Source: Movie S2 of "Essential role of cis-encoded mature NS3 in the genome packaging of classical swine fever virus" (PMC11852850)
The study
The authors ask what CSFV needs to package its RNA into particles. They put a helper virus and a subgenome lacking the core-to-NS2 region (a "DI", which replicates but carries no structural protein genes) into the same pig kidney cells (SK-6), then add the filtered supernatant to fresh cells.

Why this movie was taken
It follows fresh SK-6 cells given supernatant from cells co-transfected with wild-type CSFV and CSFV-DI-N2177Y-mCherry. This DI carries the NS3 helicase mutation N2177Y, known to compensate for a missing core protein. Companion movies show the DI without the mutation, and the mutant DI with a coreless helper. Single panel: bright field (grey) overlaid with mCherry (red), which reports cells expressing the DI; the helper virus is unlabelled. Cells were checked for fluorescence at 12 h after infection; images were taken every 15 min, and the movie was compiled at 3 frames per second. No clock or scale bar is visible in the frames supplied; scale not given.

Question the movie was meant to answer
Does the red signal change over time in the cell layer, and if so when, where and how?

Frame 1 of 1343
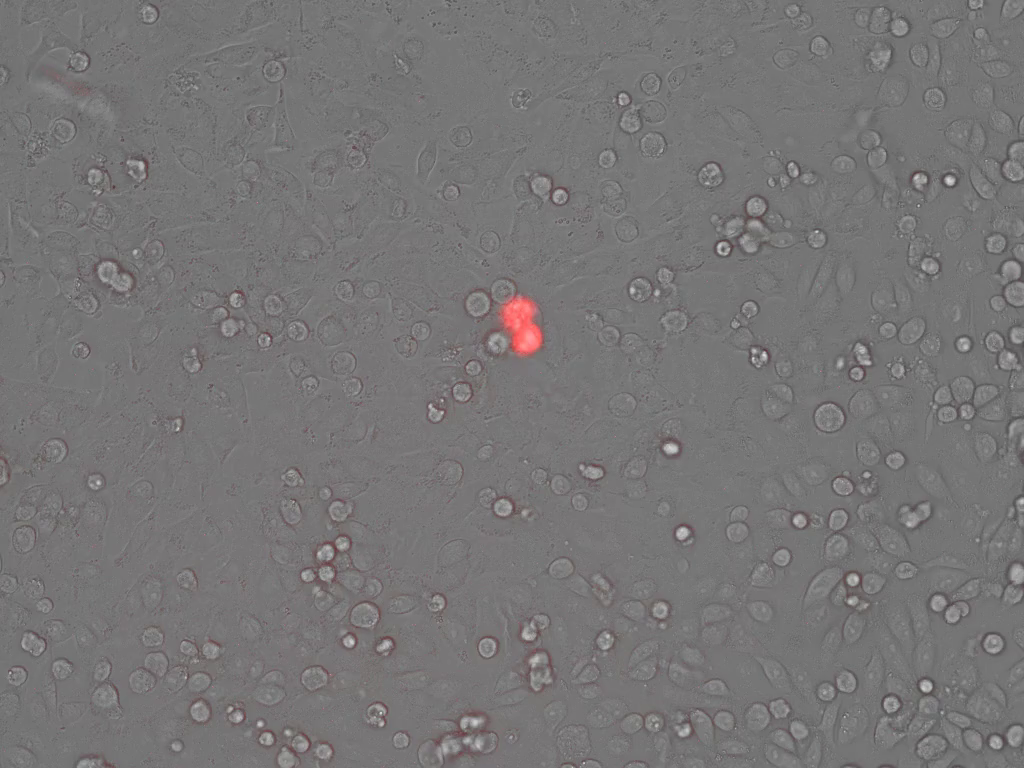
The SK-6 layer is at an early stage of DI gene expression, with mCherry confined to two touching cells while every other cell lacks clear signal. CSFV is an enveloped, positive-strand RNA virus: its genome is translated in the cytoplasm into one polyprotein, and the nonstructural proteins, including the NS3 helicase, copy the RNA on cellular membranes. The DI can do this alone, but without the core-to-NS2 region it cannot build particles. To reach these fresh cells through filtered supernatant, it most likely travelled in particles whose structural proteins came from the helper. To spread onward, it would again need helper in the same cell, so the experiment tests whether N2177Y DI RNA keeps being packaged and passed on.

The bright pair indicates translation from replicating DI RNA. They could be daughters of one infected cell, neighbours infected separately, or one could have infected the other; a single frame cannot say. Both look rounded, one evenly filled and the other mottled, possibly from stress, though many mCherry-negative cells are round too, whether dividing, loosely attached or dying. Other cells remain spread and flat, available as hosts. Unlabelled helper may already be in any of them, so a dark cell is not necessarily uninfected.

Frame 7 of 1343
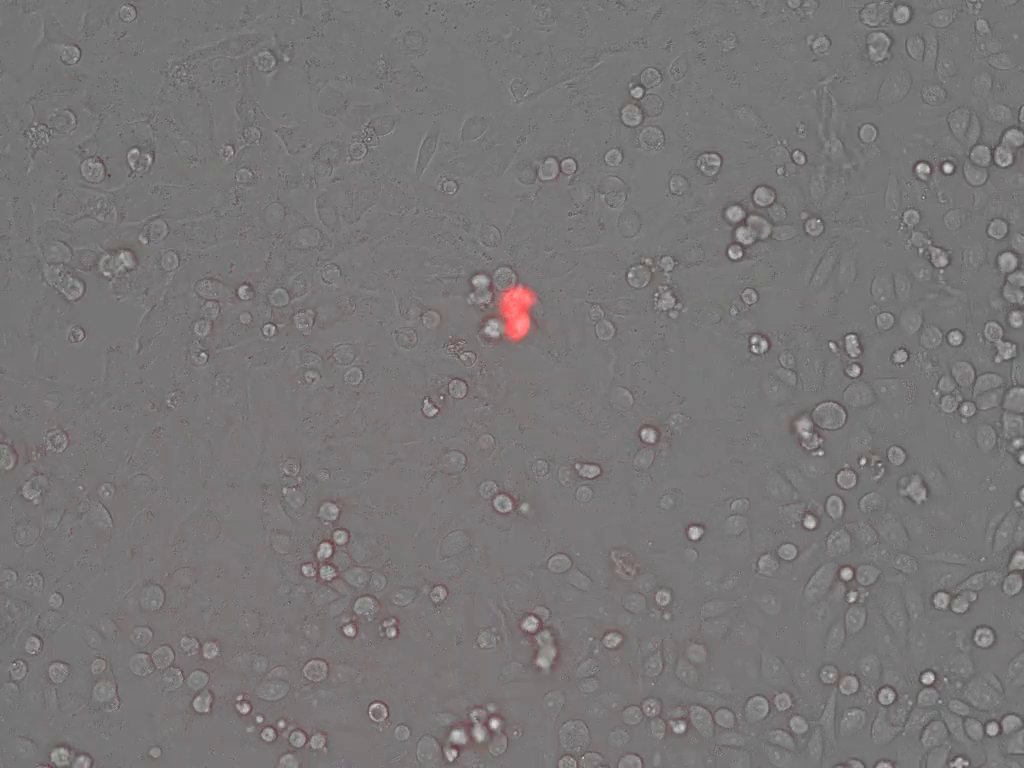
Infection by the DI has not visibly spread: mCherry stays in the same two touching cells, and no neighbour, including the round cells against them, has switched it on. This is expected over so short an interval. A newly infected cell must take up a particle, then translate and copy the DI RNA before enough mCherry accumulates and matures, a process of hours. Particles may already have passed to neighbours without showing.

The pair remains strongly labelled, so both cells still retain the reporter. The mottled cell now looks more evenly filled and its partner less round, so they are probably changing shape, though neither has clearly divided or burst. Beside them, an unlabelled round cell has become a two-lobed, refractile body, from either division or blebbing. Elsewhere, some mCherry-negative cells have become granular or clumped. This suggests cell death without detectable DI expression, but cannot reveal whether unlabelled helper virus is involved.

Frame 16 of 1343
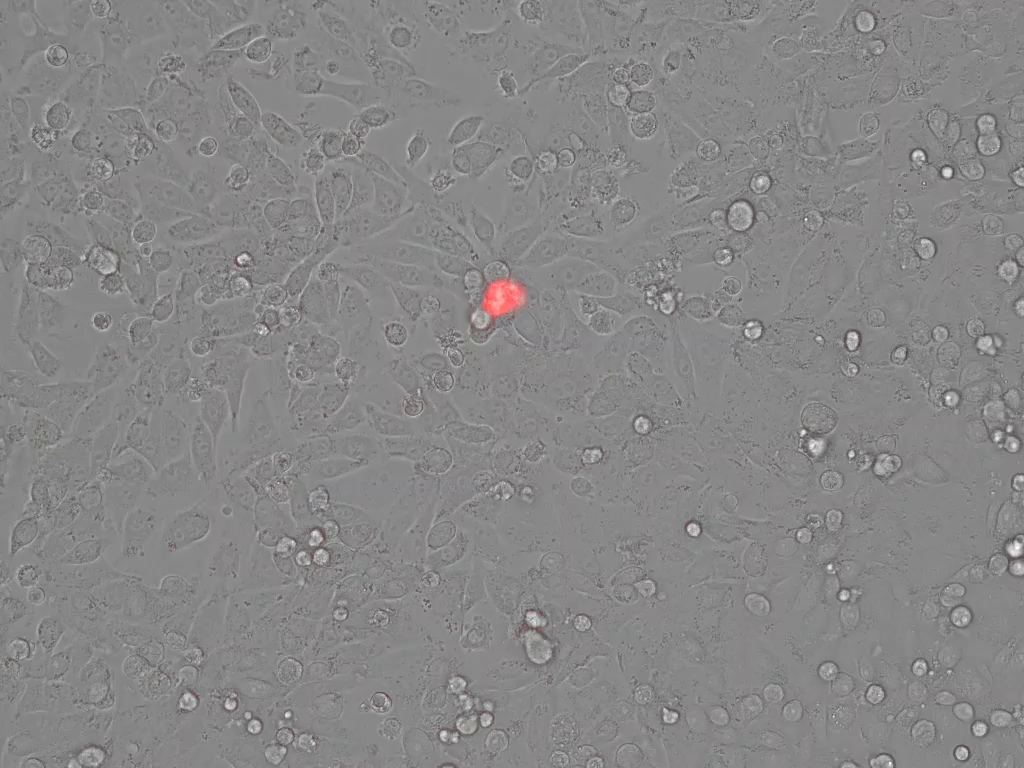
The DI-expressing pair draws together while infection stays visibly confined to it. The two mCherry lobes close into one compact, mottled patch, and the separate lower lobe is lost, with no matching labelled cell or debris nearby. The cells most likely slid over or pressed against each other, or one retracted; fusion is possible but CSFV is not known for it, and overlapping cells would look the same here. The earlier count of two cells is therefore less certain, since a single lobed cell could also have contracted. The strong signal argues against widespread leakage of mCherry from a burst cell.

No neighbour has switched on detectable mCherry, including the round cells touching the patch, so any newly delivered DI has yet to yield visible reporter. A focus change now reveals many spread, spindle-shaped cells around it, so the layer holds far more attached potential hosts than the earlier view suggested. Scattered granular, mCherry-negative cells persist among them, probably dying, without evidence that DI expression is the cause.

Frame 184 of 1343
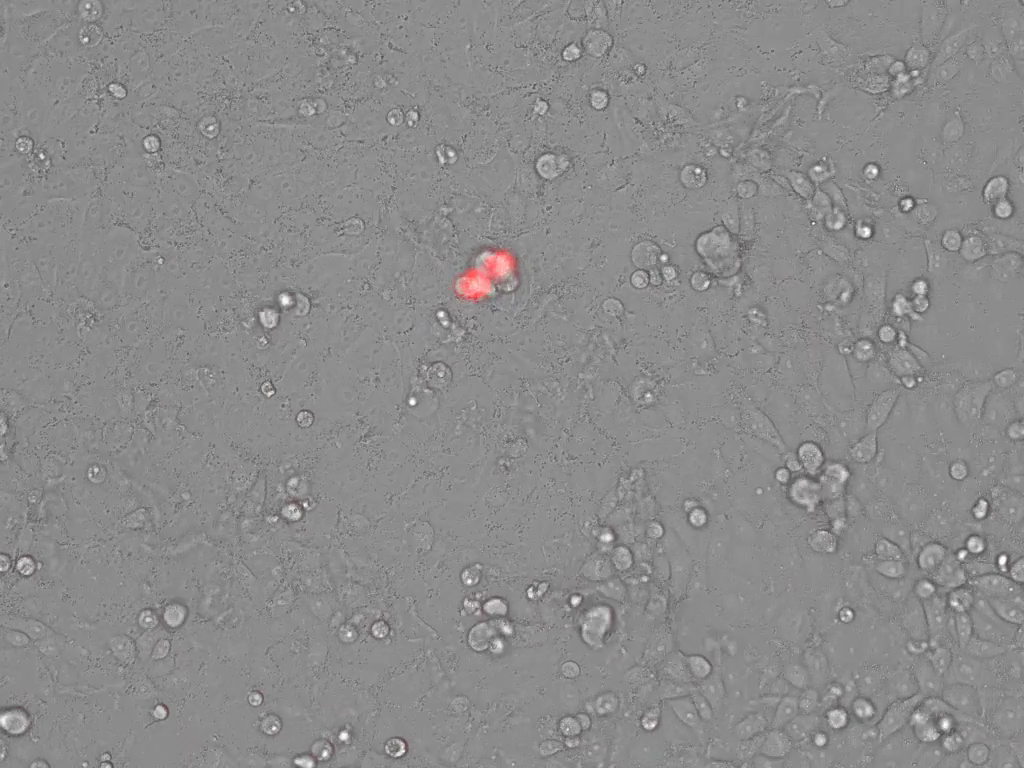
The DI-expressing cells come apart again, and a cell pressed against one of them begins to show faint mCherry. The compact patch first resolves into two rounded labelled cells with unlabelled round cells between them, which then swing around and draw back together as a tight cluster. This makes lasting fusion in the earlier patch unlikely; overlapping cells fit better, though division of a single contracted cell is not excluded. Being round and mobile, the pair is probably only loosely attached. Both keep strong mCherry, so neither has obviously burst.

Late in the interval a granular, previously unlabelled cell on the outer side of one labelled cell carries dim, speckled mCherry, at its clearest less than half as bright as its neighbour, before partly slipping behind it. Other unlabelled cells in the same cluster stay dark, so glow from the bright pair is not the whole explanation. It may be starting DI expression, either from a particle passed on nearby or from a slow infection by the original inoculum; mCherry taken up from a neighbour, or a labelled cell lying out of focus, could look similar.

Elsewhere, mCherry-negative cells gather into lobed clumps, including one near the pair, probably by adhesion of rounded cells. The flat layer has become hard to outline, largely through focus, so its loss cannot be inferred.

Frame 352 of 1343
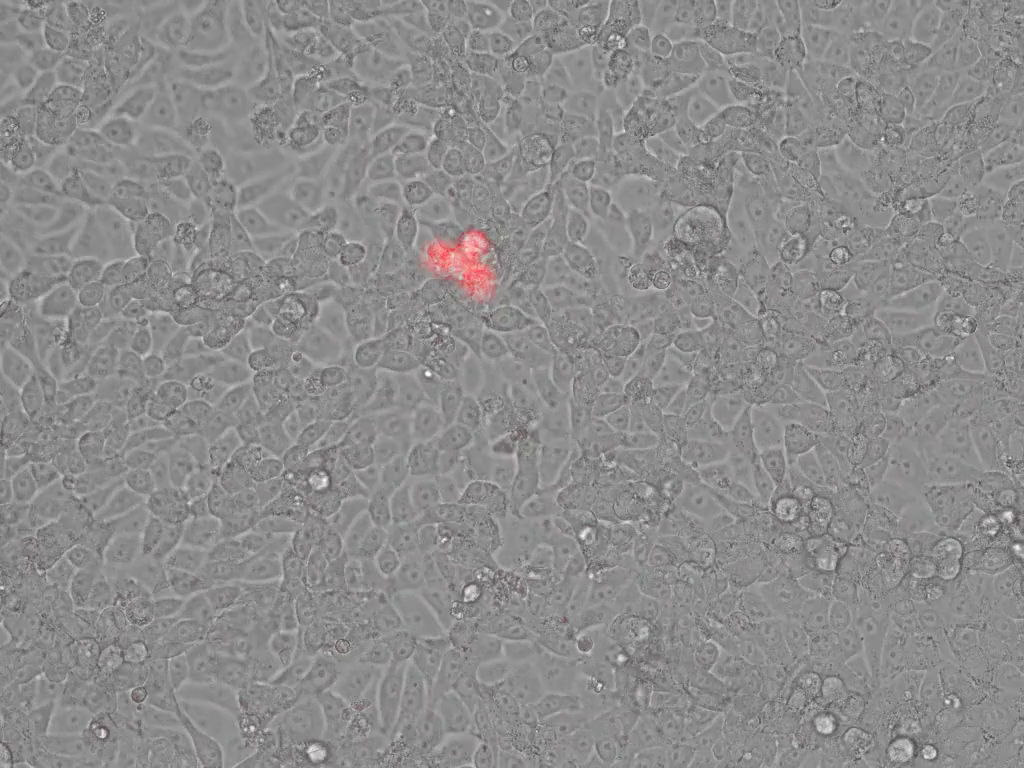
The DI-expressing focus grows from two labelled cells to three, while the surrounding layer fills with potential hosts. The faintly labelled cell on the edge of the pair swings clear of its bright neighbour and brightens steadily at matching focus, from roughly half to more than four-fifths of the others' intensity in a little over two hours. That gradual rise fits new DI translation better than division, which should hand a daughter cell bright reporter at once. It is probably the first new infection seen here, passed on locally or begun slowly by the original inoculum; uptake of reporter or movement into focus cannot be excluded.

The three then hold a stable triangle around unlabelled cells before closing up. Signal now reaches the formerly unlabelled centre, but cell overlap and changed focus could explain this as well as further DI expression.

Spread cells become increasingly visible, now forming a nearly continuous sheet. Proliferation probably contributes, though refocusing exaggerates the change. The sheet remains without clear mCherry beyond the cluster, so DI has at most reached one touching neighbour and has not spread outward, despite abundant hosts.

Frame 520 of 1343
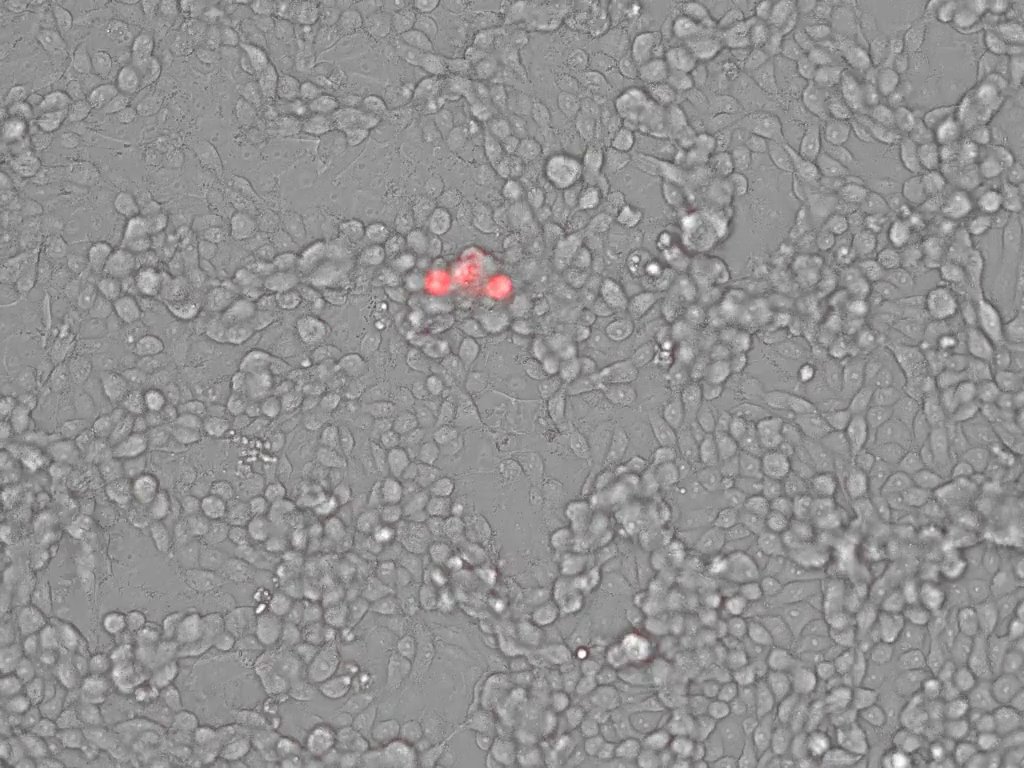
The DI-expressing focus rearranges and still does not spread, while the uninfected-looking layer around it keeps growing. The upper labelled cell appears to slip inward and the three spread into a shallow arc, with two compact, evenly labelled round cells flanking a mottled middle one. This makes cell movement the better explanation for the signal in the formerly unlabelled centre, rather than new DI expression. The patchy middle signal probably reflects overlap with unlabelled cells, though reporter loss or cell damage is possible.

Related CSFV DIs can kill SK-6 cells in other work. The outer cells' rounding could be early stress of this kind, but many mCherry-negative cells are equally round, and no labelled cell visibly bursts.

The neighbouring cells crowd into thicker ridges and mounds, also at matching focus, probably through division and adhesion. The spaces between are not all bare, since thin, spread cells occupy some of them. Despite close contact with the focus, none shows clear mCherry, so onward particle transfer remains undemonstrated.

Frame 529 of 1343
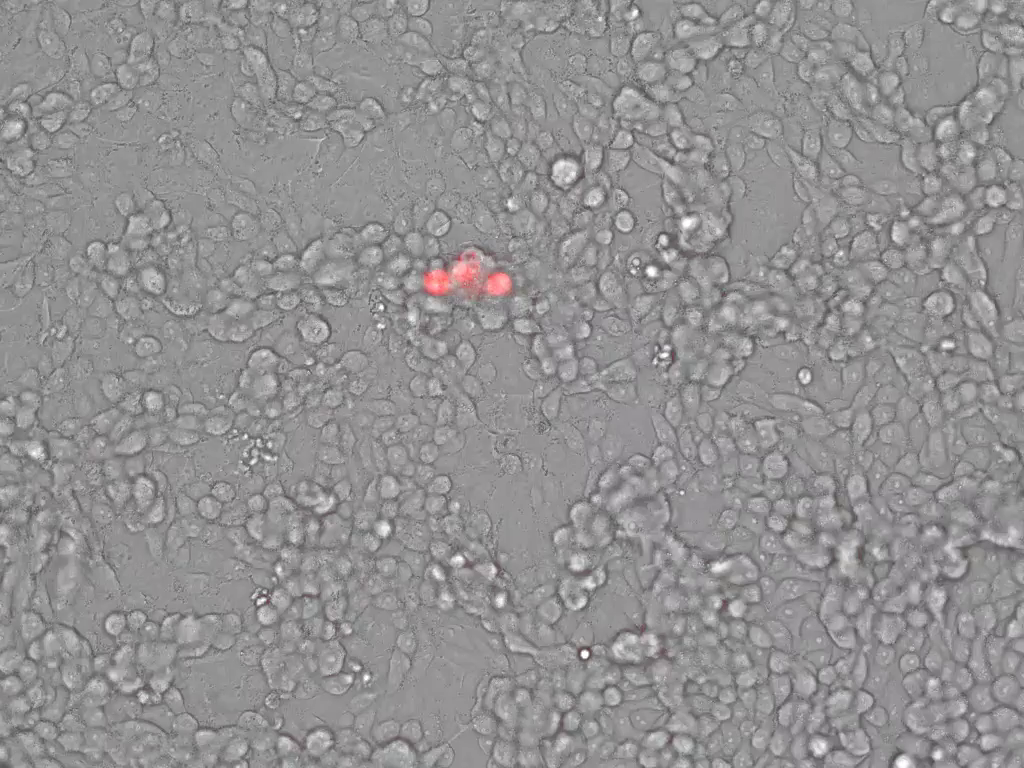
DI infection stays confined to the same three labelled cells, and the focus neither gains nor loses an mCherry-positive cell. The two outer cells hold their places on either side of the patchy middle one and remain strongly labelled, so none has clearly burst or divided. The outer cells look speckled during a brief focus shift and smooth again afterwards, so mottled mCherry is weak evidence for stress or damage, contrary to my earlier suggestion.

The same shift shows that flat cells with closely apposed borders line much of what looks like open space between the mounds. The culture is therefore closer to confluent than it appears, with rounded cells probably piled on or among this sheet. These cells offer potential hosts beside the focus, yet none shows clear mCherry. Lack of cell contact is thus an unlikely limit on spread; scarce helper, few packaged DI particles, or the delay before visible reporter could each explain it.

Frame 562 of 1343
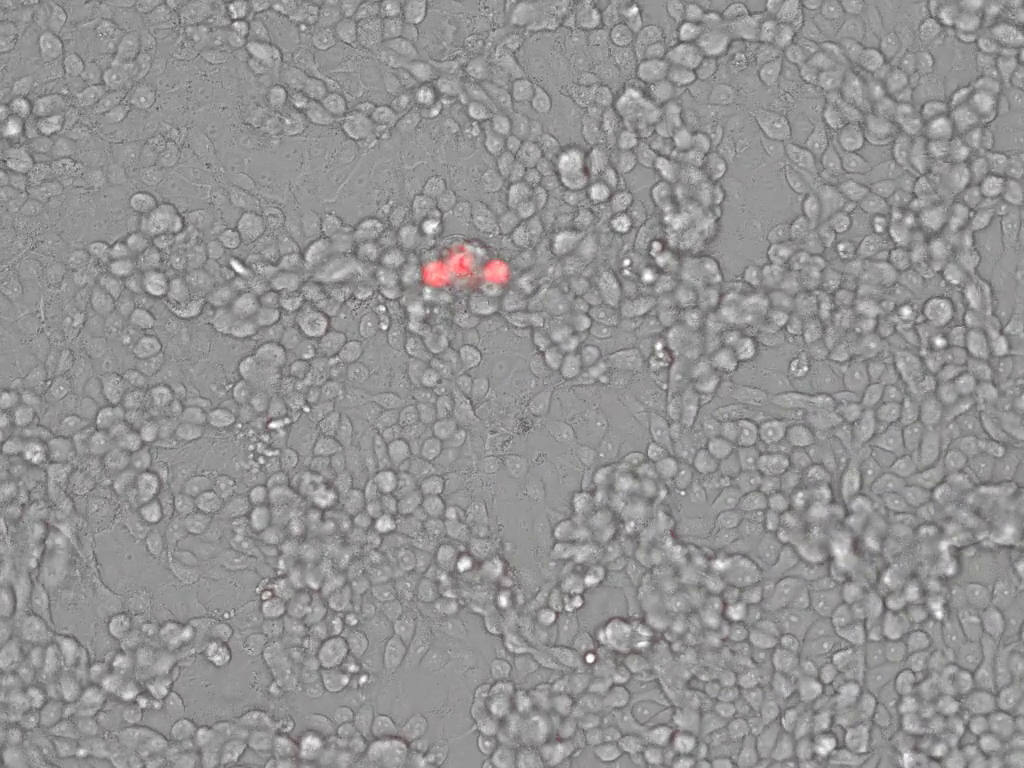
DI expression stays confined to the same three-cell focus, and the main change is within it. The middle cell's patchy mCherry gathers into a smaller, brighter, curved patch while the two outer cells hold their positions and stay strongly labelled. The cell is probably contracting or shifting against the unlabelled cells that overlap it, since a newly infected cell would be expected to brighten from dim, diffuse signal. Early damage is possible, but the persisting signal argues against a burst.

Cells around the focus remain without clear mCherry, including those touching it, so onward DI transfer is still not shown. A small mCherry-negative cell just above the trio becomes rounder and more refractile, either entering division or detaching. Farther away, another round, refractile, unlabelled cell turns granular and lobed, more like blebbing death than division. Such turnover without detectable DI continues in a layer that otherwise looks well populated, and unlabelled helper virus could contribute to it unseen.

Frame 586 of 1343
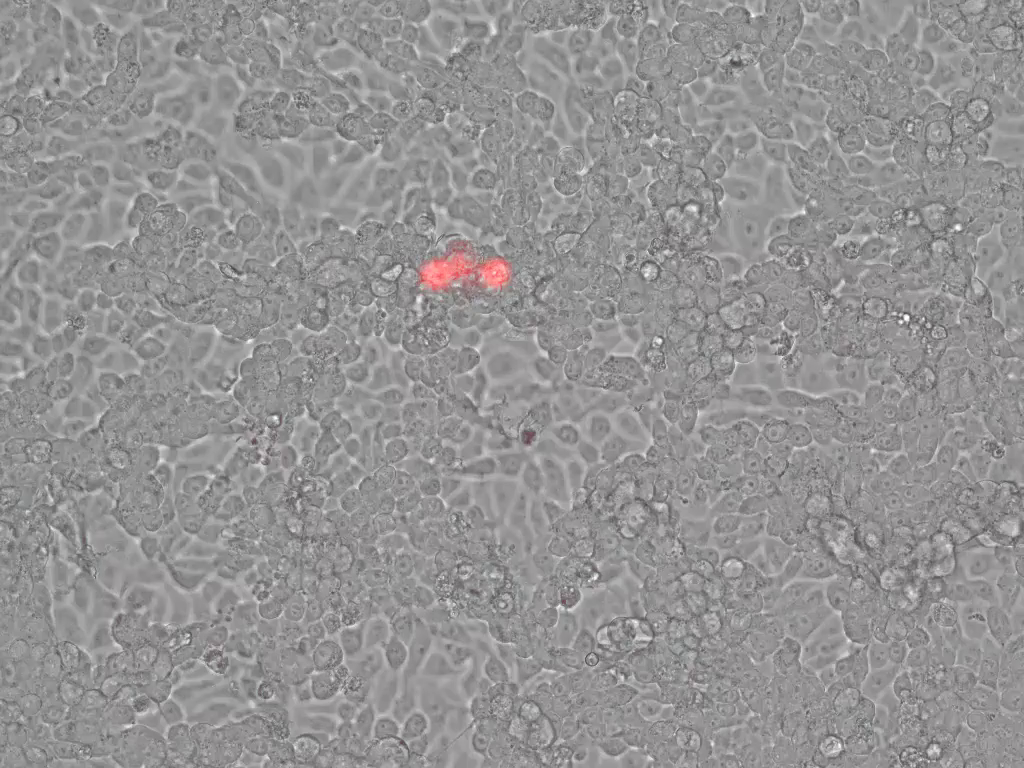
DI infection remains confined to the same three cells, with no convincing new mCherry-positive neighbour. The outer two hold their places and their strong signal, so reporter expression or retention continues without an obvious burst. The middle cell keeps its bright patch at matching focus but looks faint and speckled in the current plane. Its patchiness is therefore a poor guide to contraction or damage, and the contraction I suggested earlier is uncertain.

The sharp change in the layer is a focus shift. It reveals broad, flat cells with touching borders across most of the apparent clearings, strengthening the case that potential hosts are plentiful and contact is not limiting.

A dark, faintly red-tinged body in the clearing below the focus lies where granular debris was already present, and similar specks occur in other clumps. These are more likely dead-cell remnants with autofluorescence or an overlay effect than new DI expression, though remnants of a DI-expressing cell cannot be excluded.

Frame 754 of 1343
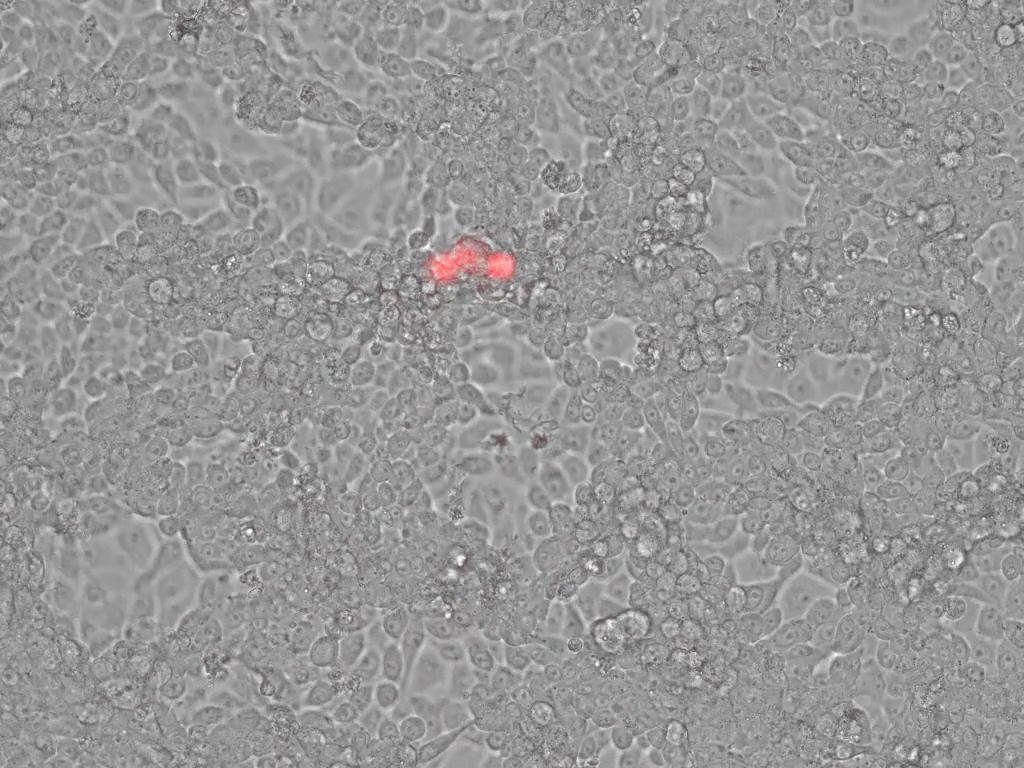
The DI-expressing trio persists without visible spread, while cells beside it show more signs of stress. The outer two stay strongly labelled and the patchy middle one keeps its signal, now almost continuous with one of them, so none has clearly burst or divided.

Along the underside of the trio, cells give way to a band of small, round, refractile and granular cells that then persists. They are probably detaching or dying, or being squeezed upward by crowding. Closeness to the trio hints at a local viral effect, but they lack convincing mCherry and similar cells occur far away, so DI-driven killing is not shown; helper alone is usually noncytopathic.

Beside the earlier dark, faintly tinged body, a second gradually forms and stays put. It darkens and compacts rather than brightening like the trio, which favours dying-cell remnants over new DI infection. Some clearings become sharper-edged, probably as the piled cells pull together, while flat potential hosts remain within them.

